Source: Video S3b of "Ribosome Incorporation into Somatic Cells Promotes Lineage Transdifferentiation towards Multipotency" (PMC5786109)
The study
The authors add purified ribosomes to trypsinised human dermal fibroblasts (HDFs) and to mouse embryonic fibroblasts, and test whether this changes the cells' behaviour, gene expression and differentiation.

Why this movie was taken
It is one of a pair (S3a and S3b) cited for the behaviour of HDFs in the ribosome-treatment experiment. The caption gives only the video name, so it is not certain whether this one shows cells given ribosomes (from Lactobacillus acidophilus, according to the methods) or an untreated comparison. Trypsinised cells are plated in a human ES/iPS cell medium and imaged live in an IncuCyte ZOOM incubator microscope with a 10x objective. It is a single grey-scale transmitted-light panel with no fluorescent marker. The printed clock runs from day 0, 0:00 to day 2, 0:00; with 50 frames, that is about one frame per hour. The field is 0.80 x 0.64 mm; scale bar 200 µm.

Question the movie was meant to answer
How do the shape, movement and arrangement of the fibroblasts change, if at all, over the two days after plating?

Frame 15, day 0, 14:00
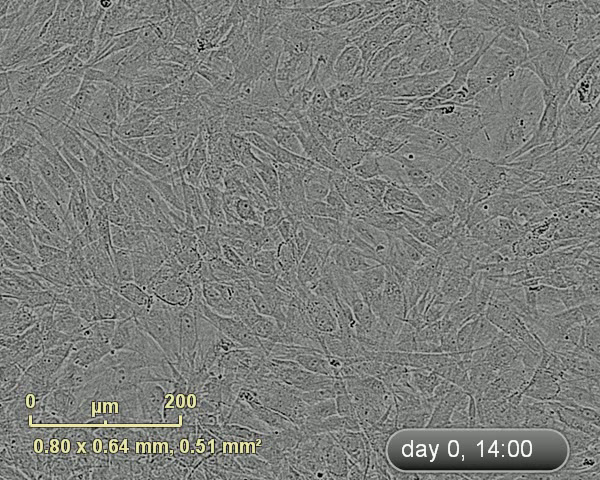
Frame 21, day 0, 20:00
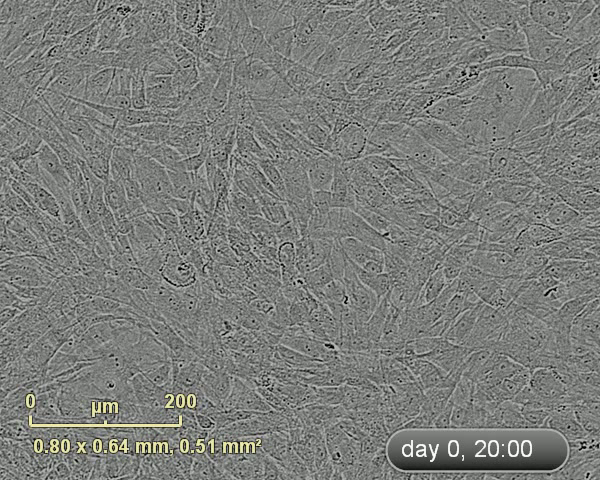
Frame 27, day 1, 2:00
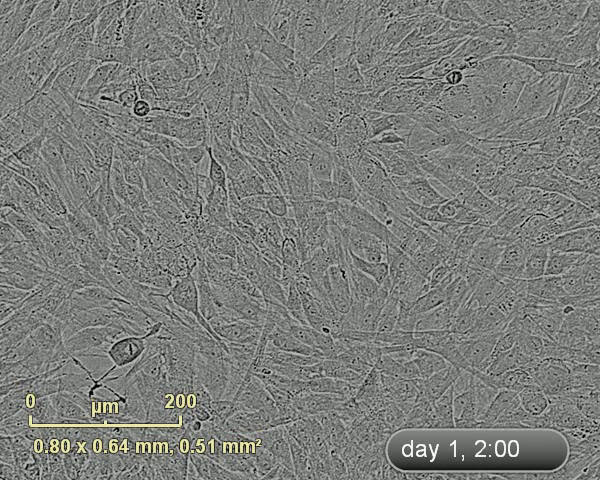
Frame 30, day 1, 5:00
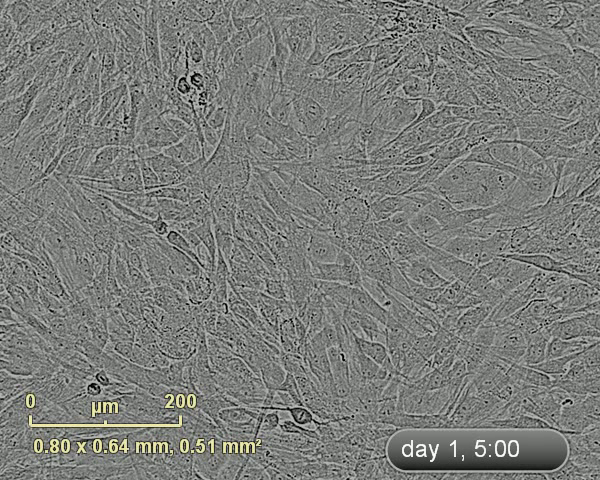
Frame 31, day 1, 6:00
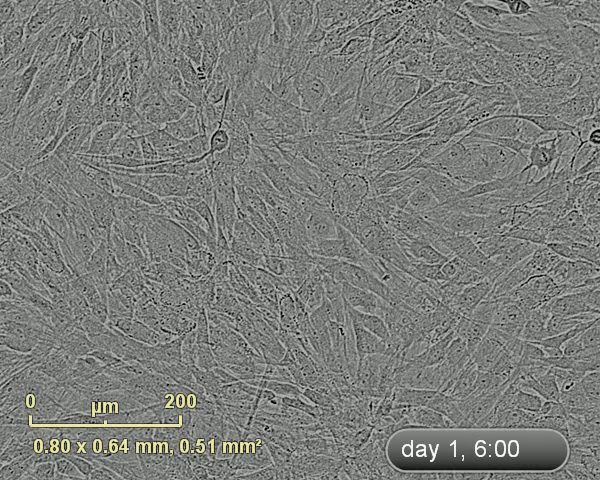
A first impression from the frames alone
A large beaded ring keeps one place for about 38 hours and slowly lengthens. Seen: dark beads trace a ring about 40 µm across by frame 11. It stays beside the same neighbours to the last frame and lengthens into an open oval or V. Some frames show nucleolus-like dots inside. Its bead-rich arc is usually the upper or upper-right part. Inference: it is too large for a typical fibroblast nuclear envelope, so it may be lysosomes, lipid droplets or ingested debris arranged around the cytoplasm of one stationary, very flat cell. Other options are debris trapped along the edge of an overlapping cell, or a deposit left where the sheet closed. Its growth argues against a closing hole. The notes describe the outline but do not explain it.

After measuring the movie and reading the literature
Long-lived beaded rings in a fibroblast sheet
In a crowded sheet of human skin fibroblasts, one dotted ring about 40-60 micrometres wide stayed nearly in place for about a day and a half, grew and then partly shrank around a slowly drifting inner dot, and is most simply explained by granules lining the central zone of one flat living cell.

When trypsinised skin fibroblasts settle into a crowded sheet, the field becomes a mesh of overlapping pale cells. In it the first reader noticed a dotted ring that seemed to hold its place for about 38 hours. No stain marks membrane, nucleus or organelle, so what the beads are cannot be tested here. What can be tested is whether the ring is one continuing object.

After removing large stage jumps, the ring is visible from frames 11-12, clear from 13 and broken but traceable at 49. A freely followed contour has a smoother area history than all 60 random tracks; its darkness, however, is not exceptional. A second test asked whether something persists inside. The darkest interior spot moves by 4 pixels or less in 81% of 36 hourly steps, against 35% in 120 random discs, none as steady. It drifts about 23 micrometres, from below the centre to the upper right, toward the bead-rich arc. It is no darker than random spots, so it is nucleolus-like only by appearance.

The claim of slow lengthening needs correcting. Area rises from about 1030 to 2080 square micrometres by the middle of the second day, then falls to about 1600, with both axes taking part. The bead-rich side is upper-right in 33 of 37 frames, and the coarse pattern lasts for hours, while single beads cannot be followed.

One ring was measured fully. A second of similar size was seen from frame 10 to 48, but tracked unstably early, and a nearby crescent shrinks rather than grows. Growth therefore belongs to this one ring only.

The simplest reading is a granule-lined boundary around the central zone of one flat living cell (about 60%). The margin of a small overlapping cell is the main rival (about 25%), and the drifting dot does not separate the two. Debris and a giant nucleus fit less well but are not fully excluded.

The source paper neither mentions nor plots the rings; all five figures were opened. The pair is cited only for migration and clustering, and since S3a clusters and this movie does not, this is probably the untreated control. Figure 2g shows granules around fibroblast nuclei. The nearest published work describes relatively immobile endosome and lysosome clouds near the nucleus, with vimentin as an anchor. Only the hollow shape and the day-long record remain, and only if the beads are such granules. None of three other movies opened offers a comparable sheet. It is real, but probably ordinary.

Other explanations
1. Beaded or granule-lined outer edge of a small cell over or under its neighbours: about 25%. For: closed contour, partly a continuous dark line (frames 18-22); the drifting inner dot fits this equally well. Against: ordinary cell edges here look bright. Needs a membrane dye; cannot be run.
2. Debris or extracellular beads on the plastic or where a gap closed: about 7%. Against: area doubles, beads shift, dot drifts inside; a passing cell beneath or above could still supply the dot.
3. Giant or polyploid nucleus outlined by granules: about 6%. For: a persistent dot inside. Against: 40-60 µm is far above nuclei in Fig 2 (roughly 20 µm by eye), and the dot moves about 23 µm within the outline.
4. Circular dorsal ruffle or podosome rosette: about 1%; these last minutes to under an hour (established knowledge).
5. Chance chain of dots or registration artefact: about 1%; contour and dot continuity lie outside 60 and 120 random controls, although darkness alone would not exclude it.

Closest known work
Nearest: PMC4930482 (passages opened): a relatively immobile perinuclear 'cloud' of endosomes/lysosomes held by ER-located RNF26, examined also in a fibroblast line. Same: granules retained near the nucleus. Differs: a cloud rather than a 40-60 µm hollow rim; time lapses of about 5 minutes, not 36 h. What is left as new is only the hollow shape and day-long record of one ring, if the beads are such granules.
PMC10505911 (passages opened): perinuclear vimentin anchors ER and endolysosomes; a possible mechanism, no such ring in the passages read.
PMC5786109 Fig 2g (opened): perinuclear granules in HDFs, stills.
PMC4988446 (opened): lipid droplets near the yeast nucleus; distant parallel.
PMC11473597 (migrasome review; opening only): extracellular beads on retraction fibres; relevant to rival 2.
Nine searches (17-19, 24, 25, 29, 31, 34, 35) gave no paper describing such a ring in confluent fibroblasts.

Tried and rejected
Per-frame darkness against random contours: too weak, especially after frame 23. Fixed-centre null favoured the ring because its centres had been fitted; repeated with free tracking. The inner-dot test also used the ring's fitted centres, with the same path shifted for controls, so its null may be somewhat generous to the ring. A larger tracking run returned nothing. Sheet displacement by block matching failed (2 of 330 blocks usable), so 'beside the same neighbours' rests on global registration and the eye. Second ring: tracker unstable before about frame 25 (3611 to 556 µm2), and the crescent shrinks from about 1300 to 250 µm2 instead of growing, so growth is not a shared behaviour. Averages of frames 16-19, 20-23 and 29-32 confirmed the contour but not a nucleus edge; 36-39 was blurred.

